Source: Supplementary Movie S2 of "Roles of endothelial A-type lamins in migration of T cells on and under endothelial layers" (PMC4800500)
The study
The authors lower A-type lamins in mouse endothelial cells (bEnd.3) with siRNA, to alter the stiffness of their nuclei, and track activated mouse T cells (DO11.10 CD4+ blasts) moving on top of and underneath the endothelial layer.

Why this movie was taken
It is the control condition (control siRNA, A-type lamins not reduced) for T cells on top of the layer. The confluent endothelial layer is grown on a nanogrooved surface that aligns the cells, treated with TNF-α and SDF-1α, and placed in a flow chamber with flow parallel to the alignment (2 dyn/cm² during imaging in the standard assay). Single panel: grey is transmitted light (DIC), showing T cells and the endothelial layer; blue marks endothelial nuclei. In DIC, T cells on top of the layer have a dark shadow around them. The yellow arrow is not explained in the text. Frames are 15 s apart, clock in mm:ss, 00:00 to 04:00. Scale bar 10 µm.

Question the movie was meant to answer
How does a T cell crawling on the endothelial layer move in relation to the nuclei of the cells beneath it?

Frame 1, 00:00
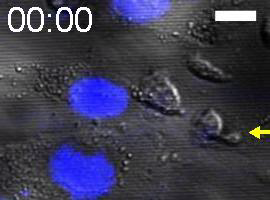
Activated CD4+ T cells are crawling over a living endothelial sheet that serves as both adhesive floor and physical terrain. In such layers, TNF-α raises endothelial ICAM-1 and VCAM-1, and surface-bound SDF-1α signals through CXCR4 to keep T cell integrins active. LFA-1 and VLA-4 then grip the endothelium against the shear while actin polymerisation pushes the front forward and myosin pulls up the rear. The endothelial nucleus is the thickest, stiffest part of each flat cell and can bulge from the apical surface. Here lamin A/C is intact, so the nuclei should have normal stiffness, and the test is whether a T cell on top crosses them, skirts them or ignores them.

At the start, the endothelial cells show three nuclei, the one in mid-field about 14 µm long, with granular cytoplasm around them. A T cell about 10 µm across, spread and dark-edged as expected for one on top of the layer, sits just beside that nucleus. The arrowed T cell, probably the one to follow, lies farther away, with a compact body and a narrow extension that may be a uropod. A third, elongated cell lies nearby. Their shapes suggest polarised, adherent cells, but one frame cannot show direction or speed.

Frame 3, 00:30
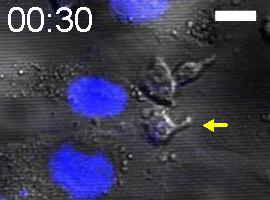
The arrowed T cell is crawling fast toward the endothelial nuclei. Its body has moved about 12 µm in 30 s (roughly 25 µm/min), with similar advances in the two 15 s steps. The narrow extension follows behind the body throughout, which supports calling it a uropod. Probably actin is spreading a front held by integrins while myosin contraction and integrin release bring the rear along. Passive washing by the flow is unlikely, since the neighbouring T cells do not move along with it, though the movie does not show flow direction.

The elongated T cell has moved about 5 µm in the same general direction, now trailing its own thin tail, and its front meets the T cell beside the mid-field nucleus. That cell reshapes and shifts sideways only a few micrometres, without mounting the nucleus. The endothelial nuclei keep their shape and place. The arrowed cell's front is now a few micrometres from the mid-field nucleus, but has not reached it, so crossing or skirting is still undecided.

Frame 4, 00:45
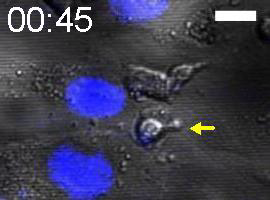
The arrowed T cell has slowed and rounded up just short of the nuclei, advancing only about 2 µm in 15 s, roughly a third of its earlier rate. The side flap it had at 00:30 is gone, the body is a compact dome with a dark rim, and the uropod still trails, ending in a knob. Probably myosin contraction briefly outpaced front protrusion while the integrins held on. It could be sensing the rising surface near the nucleus, but T cells also pause spontaneously. Its front now points toward the space between the two lower nuclei.

The neighbouring T cell has become the more active one: it has swung its long axis toward the mid-field nucleus and pushed its front about 4 µm to the nuclear margin, without clearly overlapping it. The elongated cell follows in contact behind, advancing only 1–2 µm. The nuclei keep their outlines, so no T cell has visibly deformed or crossed one yet.

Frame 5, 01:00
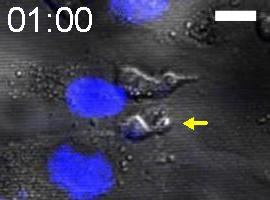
The arrowed T cell has restarted and is steering into the gap between the two lower endothelial nuclei. Its body has advanced about 4 µm in 15 s (roughly 15 µm/min), faster than in the pause but still slower than its first run. The dome has stretched into a wedge-shaped front, while the rear knob has come forward about 2–3 µm and the thin uropod is now a shorter, thicker rear. Probably renewed actin protrusion is pulling the front ahead as myosin retracts the rear. A faint nuclear-channel signal in the leading half may be the T cell's own nucleus, which typically sits ahead of the uropod.

The front now lies beside the lower margin of the mid-field nucleus without clearly covering it, favouring skirting so far. The neighbouring T cell edges about 2 µm along the nucleus's other side, and its dark front border now laps up to about 2 µm over the nuclear rim, part of which may be DIC shadow; the elongated cell follows in contact. The endothelial nuclei show no clear indentation or displacement.

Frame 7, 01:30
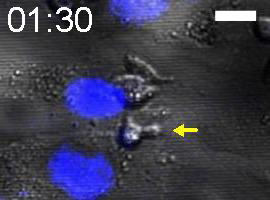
The arrowed T cell has slowed again at the mouth of the gap, turning rather than pressing forward. Over 30 s its body has moved only about 2–3 µm, partly sideways, away from the mid-field nucleus and toward the lower one. The body has rounded up and the thick rear has thinned to a stalk with a knob. Weak front protrusion under continued myosin contraction would explain this, perhaps as the cell samples a route between two raised nuclei. The nuclear-channel signal travels with the body, strengthening the idea that it is the T cell's own nucleus.

The elongated T cell has broken its broad contact with the neighbour and is sliding past on the side away from the mid-field nucleus, its tail advancing about 6 µm. The neighbour has shortened against that nucleus and laps about 2.5 µm over its rim, as it did at 01:15, while most of its body stays beside it. It is thus working along the edge rather than strictly keeping off it, though DIC shadow may exaggerate the overlap. The endothelial nuclei hold shape and place, so skirting remains favoured for the arrowed cell.

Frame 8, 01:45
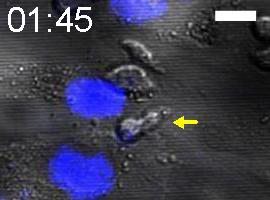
The arrowed T cell is re-aiming at the mouth of the gap rather than passing through it. Its leading end stays within about 1–2 µm of its former position, now nearer the mid-field nucleus, so the sideways turn at 01:30 did not last. Its rear has swung about 3 µm toward the neighbour, and the thin stalk has become a broad, ruffled connection. Probably the uropod let go and was re-anchored while cytoplasm spread back into it. The nuclear-channel signal now lies at the leading tip, as expected for a T cell nucleus carried ahead of the uropod.

The neighbour has spread a broad, arched front and shifted about 2 µm along the mid-field nucleus's margin, away from the arrowed cell; that looks like edging around, not climbing. The elongated cell has shortened, thickened and pulled about 3–4 µm clear of it. The endothelial nuclei hold shape and place, so neither crossing nor completed skirting is shown yet.

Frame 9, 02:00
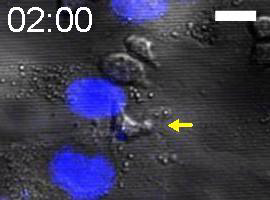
The arrowed T cell has spread a thin front toward the mid-field endothelial nucleus, and for the first time part of it seems to overlap the nuclear edge. A ridge with a dark border now runs about 2–4 µm inside the lower margin, while the T cell's own nuclear signal stays outside, within about 1–2 µm of its former place. Probably actin is driving a flat sheet up the nuclear flank before the bulky cell body commits, so this is probing rather than crossing. Its rear has shortened by about 2 µm and the broad connection has thinned, consistent with myosin-driven retraction.

The neighbour has glided about 3–4 µm along the nucleus's far margin, rounded and with little overlap, which strengthens skirting for that cell. The granules at its former rear stayed behind, so they probably belong to the endothelium. The elongated cell has thickened and drawn in its tail. The endothelial nucleus shows no clear dent or displacement.

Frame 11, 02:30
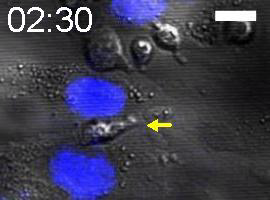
The arrowed T cell has abandoned its probe of the mid-field endothelial nucleus and is now threading the gap between the two lower nuclei. The overlapping ridge was gone by 02:15. The front then surged about 5 µm in 15 s, roughly double the preceding step, and now lies most of the way along the nucleus. Its own nuclear signal has moved in beside the lower nucleus. The rear knob, which had barely moved by 02:15, came forward about 3 µm during the same 15 s as the surge. Probably actin built a new front along the lower, flatter path while myosin hauled the rear along more slowly. The body is drawn out to about 15 µm, perhaps guided by the nuclear flanks and the grooves. This strongly supports skirting.

The neighbour has glided about 6 µm away from the mid-field nucleus, while the formerly elongated cell has rounded up nearly in place. A probable newcomer, trailing a tail, has covered about 13 µm in 15 s and touches the upper nucleus's edge; that speed suggests flow may assist it. The endothelial nuclei show no clear deformation.

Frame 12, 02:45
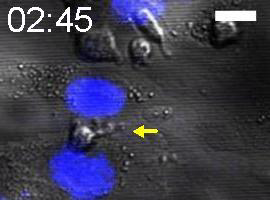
The arrowed T cell is nearly through the gap, having shortened and drifted toward the lower endothelial nucleus. Its body has advanced about 4–5 µm in 15 s and its rear tip about 3 µm or more, while the drawn-out form has gathered into a compact body with a thin, beaded uropod. Probably myosin is bunching the cell forward as rear adhesions release. Its underside now meets the lower nucleus and laps its rim by no more than about 1 µm, and its own nuclear signal runs into that nucleus's outline. The hollow in the lower nucleus's upper margin was there before any T cell arrived, so it is not a dent made by this one. The bulk still passes between the nuclei, so skirting holds.

The newcomer behaves differently: it has flattened and lengthened, and its front now lies about 4 µm inside the upper nucleus's outline, the clearest overlap so far. Nuclei are therefore not absolute barriers to T cells on top, though a full crossing is not yet shown. The neighbour continues about 2 µm away from the mid-field nucleus, while the rounded cell stays put.

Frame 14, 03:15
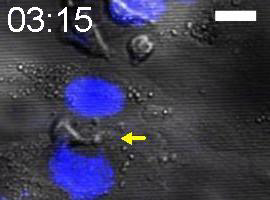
The arrowed T cell is emerging from the gap between the two lower nuclei, having grazed the lower one without climbing it. Its front surged about 4 µm by 03:00, then only about 1 µm more, and now reaches about 3–4 µm past the mid-field nucleus. The compact body has opened into a broader front with an oblique ridge while the uropod shortened and swung toward the lower nucleus, suggesting actin-driven spreading followed by rear contraction. Its outermost "bead" stayed behind, so it was probably endothelial granules or shed material. At 03:00 the body lapped about 2 µm over the lower nucleus's near lobe. That lobe looks about 1 µm taller while the T cell is there, most simply because the T cell's own nuclear signal merges with it; the hollow beside it is as deep-set as before, so no denting is shown.

The newcomer has drawn in its tail and now lies largely over the upper nucleus, showing that a T cell can mount a nucleus of normal lamin content; exit across the far side is unseen. The neighbour has glided another 3–4 µm away, while the rounded cell stays put. Another round T cell vanished by 03:00, probably detached by flow.

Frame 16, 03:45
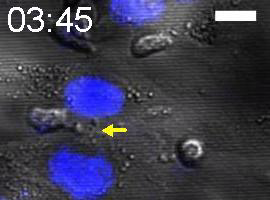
The arrowed T cell has cleared the gap, so its route past both lower endothelial nuclei is a completed skirt. Until 03:30 its front gained only about 1 µm while the cell turned, raising a ridge that lapped about 2 µm over the trailing corner of the mid-field nucleus. It then surged about 4 µm in 15 s, coming off that corner, carrying its nuclear signal forward and trailing a short uropod. Probably actin rebuilt the front before myosin contraction drew the rear along. With the T cell gone, the lower nucleus's lobe is back to its earlier height and its hollow is unchanged, so the passage left no visible dent.

The newcomer has moved off the upper nucleus, its rim at the far edge by 03:30, so it crossed the part of that nucleus in view without a lasting outline change. T cells on top thus use both routes here. The formerly rounded cell has re-spread to about 10 µm, and the neighbour moves on. A round T cell, absent at 03:30, was probably just captured from flow and has not polarised.

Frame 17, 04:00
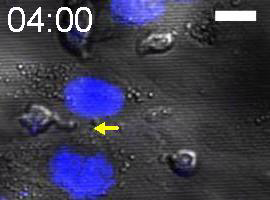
The arrowed T cell is crawling on beyond the gap, which confirms that it has gone around both lower endothelial nuclei. Its body and nuclear signal have moved about 2–3 µm in 15 s (roughly 10 µm/min), slower than the last surge. The front has become broad and angular, while the rear tip has followed only about 1 µm, drawing the uropod into a stalk with a terminal knob. Probably actin protrusion is outpacing release of the rear adhesions, as at earlier restarts.

The lower nucleus keeps the same lobed margin it had before the T cell arrived, and the mid-field nucleus is unchanged. Nuclei with normal lamin content thus show no lasting mark of a T cell passing against them, though an outline seen from above would miss a small vertical dent.

The newly captured T cell has shifted about 3 µm but remains round, so early crawling and flow-assisted creep are both possible. The re-spread cell has drawn in slightly. Over four minutes, this control layer has shown skirting and a crossing, too few cells to establish a preference.

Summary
Activated T cells crawled over a TNF-α/SDF-1α-treated endothelial layer in a polarised stop-and-go cycle. Probably, integrins gripped the endothelium while actin extended the front and myosin drew in the uropod. The arrowed T cell travelled about 42 µm in four minutes, averaging roughly 10 µm/min. It ran at about 25 µm/min until 00:30, then slowed, rounded and re-aimed at the mouth of the gap between two endothelial nuclei (00:45–01:45). At 02:00 it apparently put a thin front on the mid-field nucleus, withdrew it by 02:15, threaded the gap at 02:30–03:15, grazing the lower nucleus at 03:00 and the mid-field one again at 03:30, and was clear by 03:45. The neighbouring T cell edged round the other side of the mid-field nucleus, lapping up to about 3 µm over its rim at 01:00–01:45. A newcomer overlapped the upper nucleus from 02:45 and left it by about 03:30. The endothelial nuclei showed no displacement or lasting deformation attributable to T cells; the lower nucleus's hollow margin was there from the start and kept its shape.

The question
Partly answered. The arrowed T cell skirted the nuclei: it approached at 01:00, passed between them at 02:45 and was beyond them at 04:00. Its overlaps with their rims, at 02:00, 03:00 and 03:30, were brief and about 2–3 µm deep, partly perhaps DIC shadow. Its neighbour also skirted the mid-field nucleus (01:00–02:45), again with rim overlap. Nuclei are not absolute barriers, however, because the newcomer crossed the visible part of the upper one (02:45–03:30); the frame edge hides the rest. The movie cannot separate avoidance from a path that simply happened to miss the nuclei. In the companion knockdown movie (S3), two T cells in turn crossed straight over one nucleus, but a handful of cells in two movies cannot show an effect of lamin A/C. A preference would need many tracks in both conditions compared with random paths.

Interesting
1. The arrowed T cell twice lapped a nuclear edge (02:00, 03:30), came off within 15 s, and then surged. It may sample height or stiffness with thin protrusions before committing its body. Confidence is low, from two events in one cell. Actin-labelled T cells imaged alongside 3D endothelial topography could test whether retractions cluster at nuclear flanks.

2. Weak nuclear-channel signal travels ahead of the uropod in the arrowed T cell, and lay beside the endothelial nucleus while the front probed it. It is probably the T cell's own nucleus, whose bulk might influence route choice; I am fairly confident of its identity, not its role. Separate T cell nuclear labels, and T cells with altered nuclear stiffness, would test this.

3. Several T cells advanced in broadly the same direction, uropods trailing, while others arrived or vanished. Flow or grooves may bias crawling; confidence is moderate for shared direction, low for cause. On TNF-α-treated human endothelium, CD4+ T cells first crawl against the flow, which needs LFA-1, then more randomly (PMC6527389); the flow direction is not shown here. Reversing or stopping flow, using flat substrates and blocking LFA-1 or VLA-4 would separate these cues.

